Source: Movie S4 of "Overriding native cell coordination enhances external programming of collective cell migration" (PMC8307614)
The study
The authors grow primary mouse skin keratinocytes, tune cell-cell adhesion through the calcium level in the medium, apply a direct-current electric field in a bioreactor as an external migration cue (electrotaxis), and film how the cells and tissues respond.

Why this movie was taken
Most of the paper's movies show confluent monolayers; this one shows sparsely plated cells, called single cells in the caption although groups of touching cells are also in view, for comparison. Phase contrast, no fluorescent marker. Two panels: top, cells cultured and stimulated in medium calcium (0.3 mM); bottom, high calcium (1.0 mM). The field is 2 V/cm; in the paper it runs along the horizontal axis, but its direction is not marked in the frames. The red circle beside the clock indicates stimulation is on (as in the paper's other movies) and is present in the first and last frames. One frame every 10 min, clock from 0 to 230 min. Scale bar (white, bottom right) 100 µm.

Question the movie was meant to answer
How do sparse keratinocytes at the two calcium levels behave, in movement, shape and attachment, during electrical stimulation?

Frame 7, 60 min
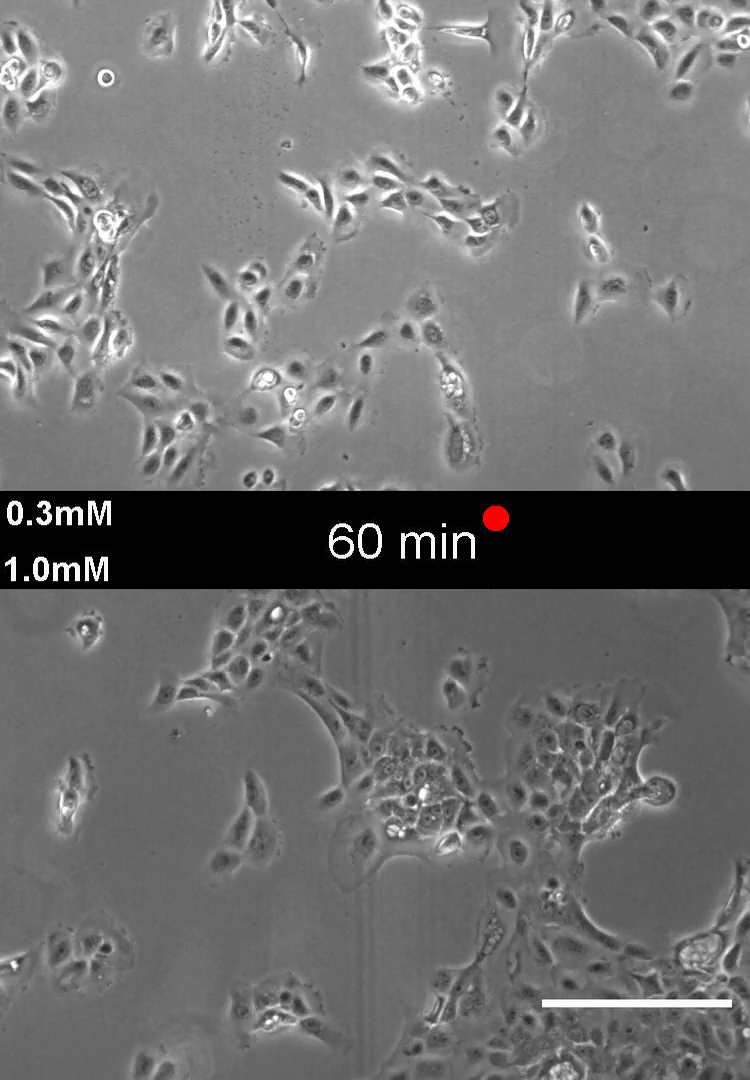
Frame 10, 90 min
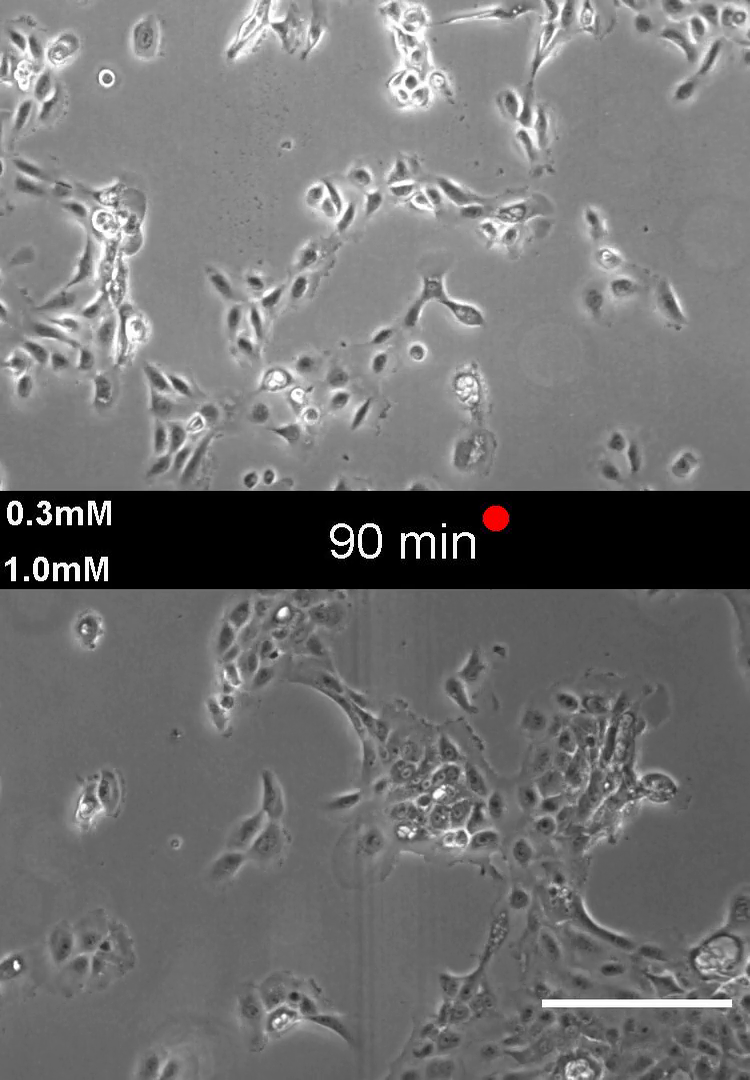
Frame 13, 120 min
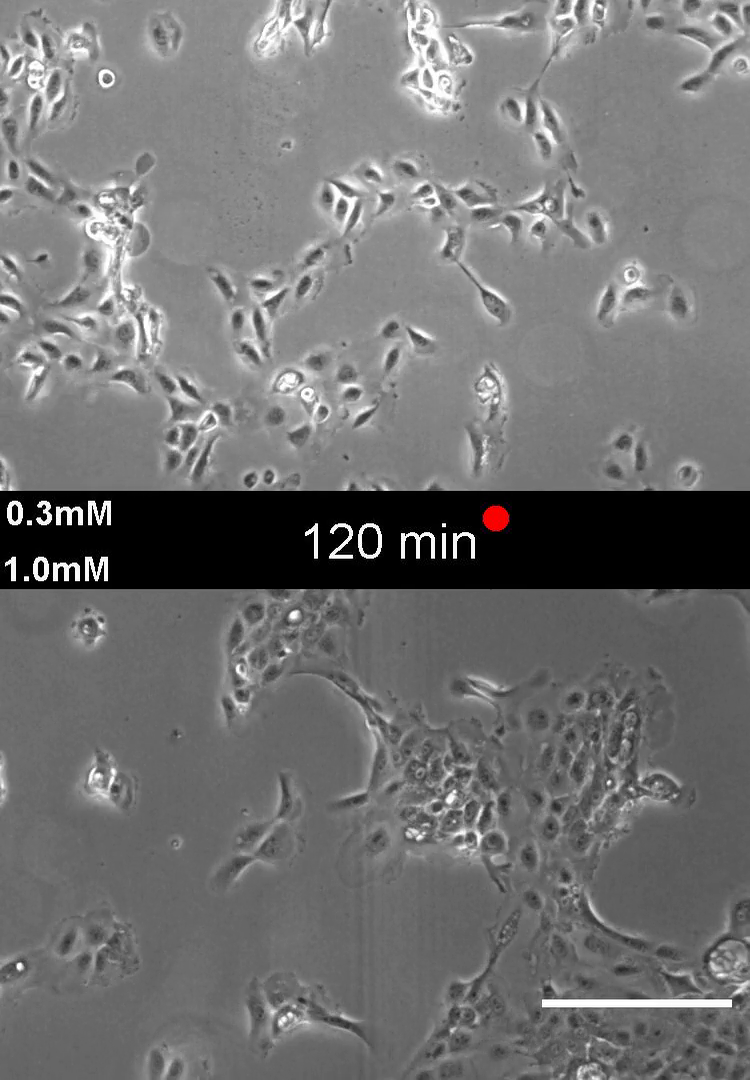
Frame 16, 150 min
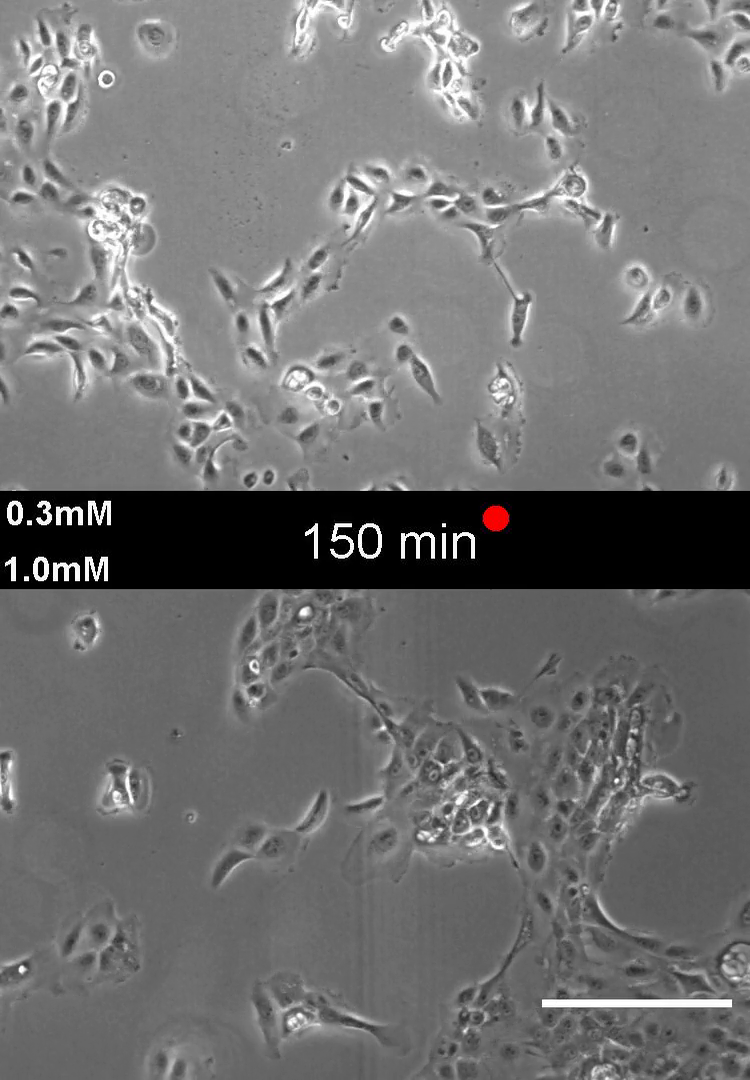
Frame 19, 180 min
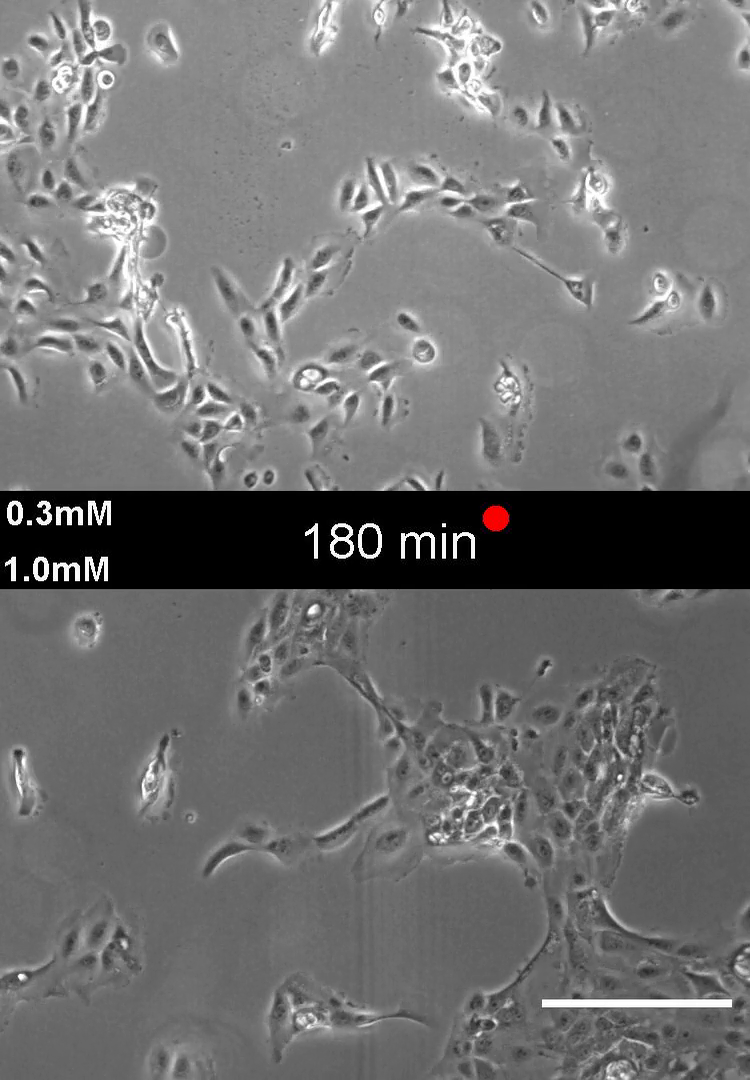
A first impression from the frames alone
A broad protrusion gives way to a smooth, cell-sized blister that lasts about two hours. Seen: an edge cell at the ridge pushes out a fan at 60-80 min. From about 80-90 min a smooth, rounded, low-contrast lobe bulges from the same place. It stays at roughly the same size and position until about 210 min and is not evident at 220-230 min. Established: ordinary actomyosin blebs usually grow and retract within minutes, so this is not a normal bleb cycle. Inference: it could be membrane detached from its cortex on a damaged leader, a swollen dying cell, or a fluid-filled blister. It marks where the sheet's advance stalls.

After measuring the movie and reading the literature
Long-lived blister on a migrating skin-cell cluster
When a broad protrusion at the front of one skin-cell cluster collapsed in an electric field, part of it became a smooth blister about 15 micrometres across that lasted about two hours and then vanished, which resembles the edge collapse and blebbing the authors already describe for larger sheets.

What cannot be settled comes first. Movie S4 has no dye, actin or membrane marker, one frame per 10 min, and no matching no-field control. Enlarged S2 cannot resolve such structures. Cause and mechanism are therefore untested, and the main claim rests on 1 blister in 1 cluster.

That blister is real. At the right edge of the left sheet in 0.3 mM calcium, a thin fan spreads at 50-80 min and becomes two smooth lobes. The upper is drawn into a tether and bulb and is gone by 140 min, about 50 min in all. The lower grows, keeps an equivalent diameter of about 13-15 um from 120 to 210 min, and is absent at 220 min. So 1 of the 2 lobes lasted about two hours.

It does not stay still: it rides 12 um with the cells. Nor does it mark a lasting stall; the edge falls back briefly, then advances with it attached. Fading is mixed: one patch goes from 23 to 8 grey levels below background, mostly within 10 min and not steadily, while the whole-outline mean shows no fading.

Ordinary blebs retract within minutes (established knowledge). S3, at one frame per minute, offers looser companions at the leading edge: 2 domes steady for about an hour and 1 body left on the substrate for 75+ min. The body is much larger than this blister and has no red signal; one dome has none and the other at most a tint. This does not show damage in those objects, though the dye would miss an anucleate one. Dye in the right-edge strip as a whole rises about nineteen-fold, not on the left. In S4's 1.0 mM panel 1 fan rounds up at 210-230 min.

My best reading, about 50%, is that the fan let go and part rounded into a passive blister on a probably damaged leading cell. A necrotic swelling bleb not made from the fan is the main rival (27%); a living fragment is possible (15%).

The source paper already reports lamellipodial detachment before cell blebbing in monolayers, with dye and velocity plots, and is the nearest known work. Irreversible necrotic blebs are known elsewhere. What is left is one measured size, lifetime and end on a cluster: a new case of a known kind, of modest interest.

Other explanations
1. Oncotic (necrotic swelling) bleb not made from the fan: about 27%. For: smooth balloon, abrupt loss. Against: the lower fan strip appears continuous with the lobe at 70-90 min, though at 10-min steps. No dye to decide.
2. Living lamella, or viable anucleate fragment: about 15%. For: the S3 objects followed are mostly dye-free; size is steady. Against: no ruffling or spreading seen.
3. Repeated short blebs aliased by 10-min frames: about 6%. Against: smooth track over 10 frames, and steady S3 domes. Not excluded in S4 itself.
4. Optical artefact or debris: about 2%. Against: it grows from the cell edge and moves with it; large out-of-focus rings passing near 110-120 min are distinct.

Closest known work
NEAREST: PMC8307614 (source; opened by keyword, three figures viewed): same cells and field, lamellipodial detachment then blebbing at the leading edge. Left as new: one measured bleb size, lifetime and end, on a cluster rather than a monolayer.
PMC6733836 (opened by keyword): transient versus irreversible, growing, necrosis-linked blebs; silver on glioblastoma cells, no field.
PMC3513597 (review, opened by keyword): oncotic blebs when membrane leaves the cytoskeleton, ending in rupture; no field or migration.
PMC4749172 (opened by keyword): carcinosarcoma cells in DC fields; living motile blebs, sometimes stabilised rather than retracted; not damage.
PMC10365154 (opened by keyword): HaCaT sheets in fields; no match for bleb, death, detach or retract.
PMC3509747 and PMC4058384 (field-pulse blebs): not in the open collection, not assessed.

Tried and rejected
Patch-registration drift check: unreliable on low-texture patches; immobile round cells judged by eye instead. Threshold segmentation: fails in most frames from 150 min; replaced by contours. Whole-contour brightness: shows no fading, reported as counter-evidence. Lasting stall at the blister: rejected. Front-only rule: by-eye, non-blind look at six frames per panel showed no comparable smooth lobe on left-facing edges or isolated cells, but one event cannot establish a side rule or a field effect. S2 before and after field onset, enlarged on both sides: too coarse; uninformative rather than negative.

